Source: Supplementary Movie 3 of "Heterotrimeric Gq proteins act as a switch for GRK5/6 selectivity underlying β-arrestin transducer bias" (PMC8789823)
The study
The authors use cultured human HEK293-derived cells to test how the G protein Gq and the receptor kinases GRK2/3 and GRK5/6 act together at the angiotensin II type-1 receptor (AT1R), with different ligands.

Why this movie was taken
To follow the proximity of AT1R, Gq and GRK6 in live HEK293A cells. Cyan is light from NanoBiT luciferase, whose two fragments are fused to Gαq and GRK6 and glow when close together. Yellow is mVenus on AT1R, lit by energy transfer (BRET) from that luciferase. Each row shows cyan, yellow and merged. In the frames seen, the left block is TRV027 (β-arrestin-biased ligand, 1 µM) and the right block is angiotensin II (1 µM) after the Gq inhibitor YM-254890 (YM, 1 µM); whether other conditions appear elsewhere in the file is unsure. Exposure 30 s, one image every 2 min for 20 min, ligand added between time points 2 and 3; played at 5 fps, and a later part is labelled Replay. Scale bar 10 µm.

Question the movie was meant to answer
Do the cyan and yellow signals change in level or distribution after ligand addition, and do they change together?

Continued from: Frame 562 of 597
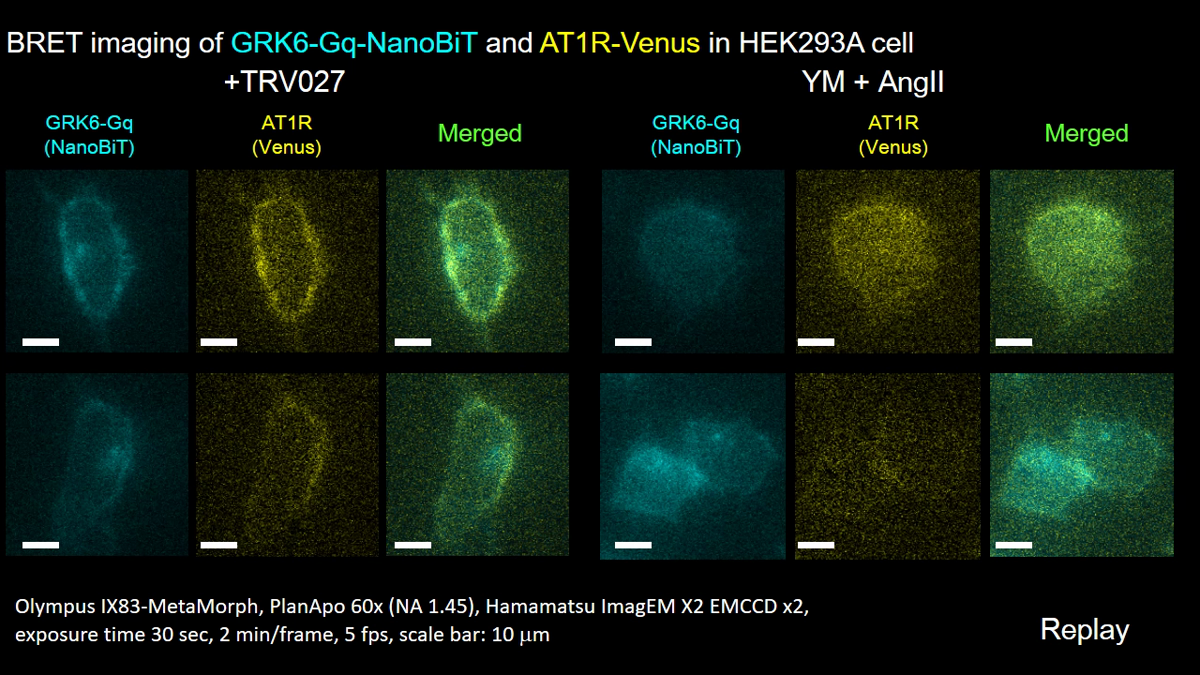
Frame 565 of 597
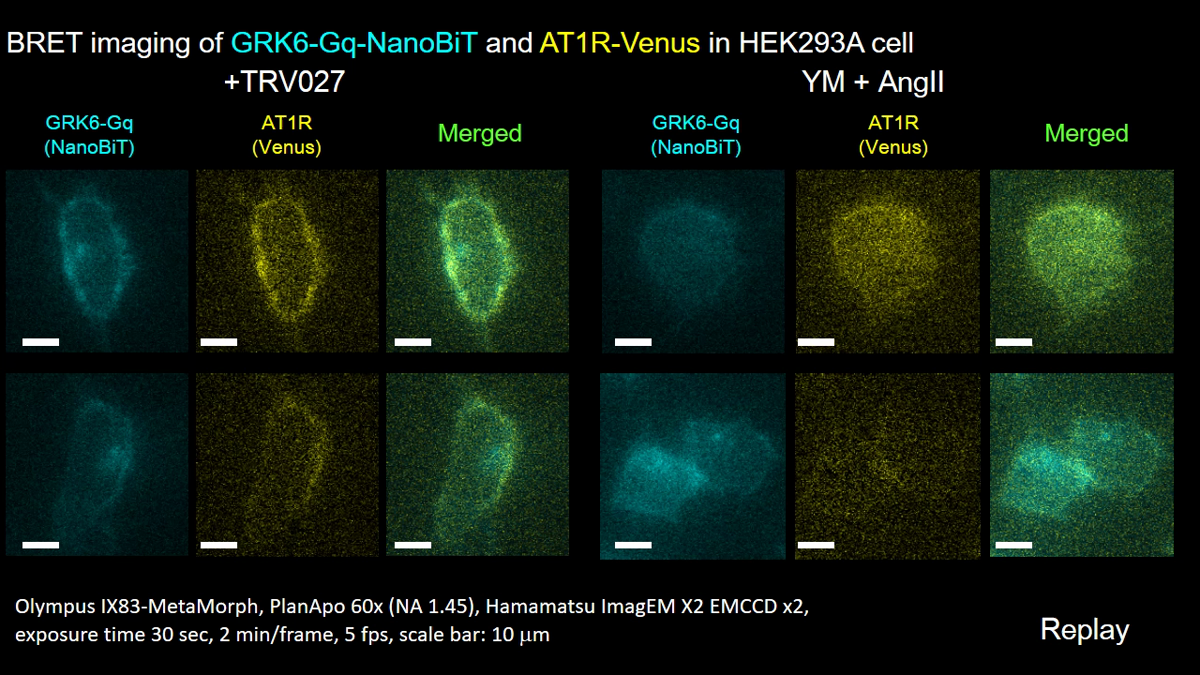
AT1R, Gq and GRK6 do not visibly change their arrangement here. Every cell keeps the same outline, and the grain around the lower YM pair matches too, so this is the time point 1 exposure still being held. It adds no evidence about how stable the assembly is before ligand.

The held view does show the starting state: the YM cells are spread and the lower pair broadly joined, while the upper TRV027 cell already has Gq–GRK6 close to AT1R along its rim. The neighbour's inner NanoBiT spot is also present with no clear Venus match, so that receptor-poor Gq–GRK6 pool does not depend on angiotensin II.

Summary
Angiotensin II-bound AT1R normally activates Gαq, and GRKs phosphorylate the active receptor. NanoBiT reports Gαq near GRK6; Venus also requires AT1R nearby. TRV027 activates Gq little, and YM holds Gαq GDP-bound (PMC10714435). The file opens with vehicle and angiotensin II alone (frames 1–303), then TRV027 and YM plus angiotensin II. Each series has 11 time points, with ligand between the second and third, and is replayed.

Before ligand (frames 330, 470), the upper TRV027 cell already has matching NanoBiT and Venus along its surface, while inner NanoBiT patches lack clear Venus. At 2–4 minutes after TRV027 it loses about a quarter of both signals in one step and does not recover. The upper cell elongates, the lower cell's outline opens out, and neither rounds.

Under YM plus angiotensin II, the upper cell contracts within 2–4 minutes (frame 514), from about 28 to 26 µm across and then to 25. The lower pair contracts over the same few minutes (frames 508–520) but stays joined. By 8–10 minutes contraction plateaus (frame 532); the upper cell becomes angular by 12–14 minutes (frame 544) and smoother by 16–18 (frame 556).

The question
The two signals do not rise together after ligand in any condition shown. Vehicle cells keep both within about a fifth, with a ratio drift of about 5%. Angiotensin II alone lowers both by about a fifth at once and by 35–40% by the end, in step, so their ratio ends unchanged. The upper TRV027 cell loses about a quarter of both; late on, Venus on its flanks falls slightly more. YM cells differ. Venus rises relative to NanoBiT from the first exposure after ligand and stays up, by about 15–20% in the upper cell and about 40% in the pair, whose total Venus rises by up to about a third. AT1R may be moving closer to inactive Gq–GRK6, so active Gq seems unnecessary for this proximity. Only three YM cells are shown, pair Venus is faint, and focus, shape and bleed-through limit interpretation. The loss under angiotensin II is not simple substrate loss, because vehicle cells keep their light.

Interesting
First, the relative Venus gain appears only with YM plus angiotensin II. Blocked Gq may stay near AT1R and GRK6 when it cannot exchange nucleotide. I am confident of the measured ratio in these cells, less so of recruitment. Test by plate-reader BRET with and without YM, with YM plus vehicle, and with a Venus-only control for bleed-through.

Second, the YM cells contract soon after angiotensin II, whereas vehicle, angiotensin II and TRV027 cells do not round. G12/13–Rho contraction is a guess: AT1R can couple to G12/13, but a BRET survey found that β-arrestin-biased ligands including TRV027 also activate G12 to some extent (reviewed in PMC6691095). Coupling alone therefore does not explain why YM is needed. Test YM plus vehicle, an AT1R blocker, a ROCK inhibitor and G12/13-knockout cells.

Third, Gq–GRK6 proximity occurs in inner patches without clear matching Venus, before and after ligand. This could be a Golgi or endosomal pool lacking receptor, or overexpressed protein in transit. Image organelle markers and directly excited Venus, and use palmitoylation-deficient GRK6. The matching rim before ligand could likewise be preassembly or crowding; titrate expression and compare an unrelated Venus-tagged membrane protein.

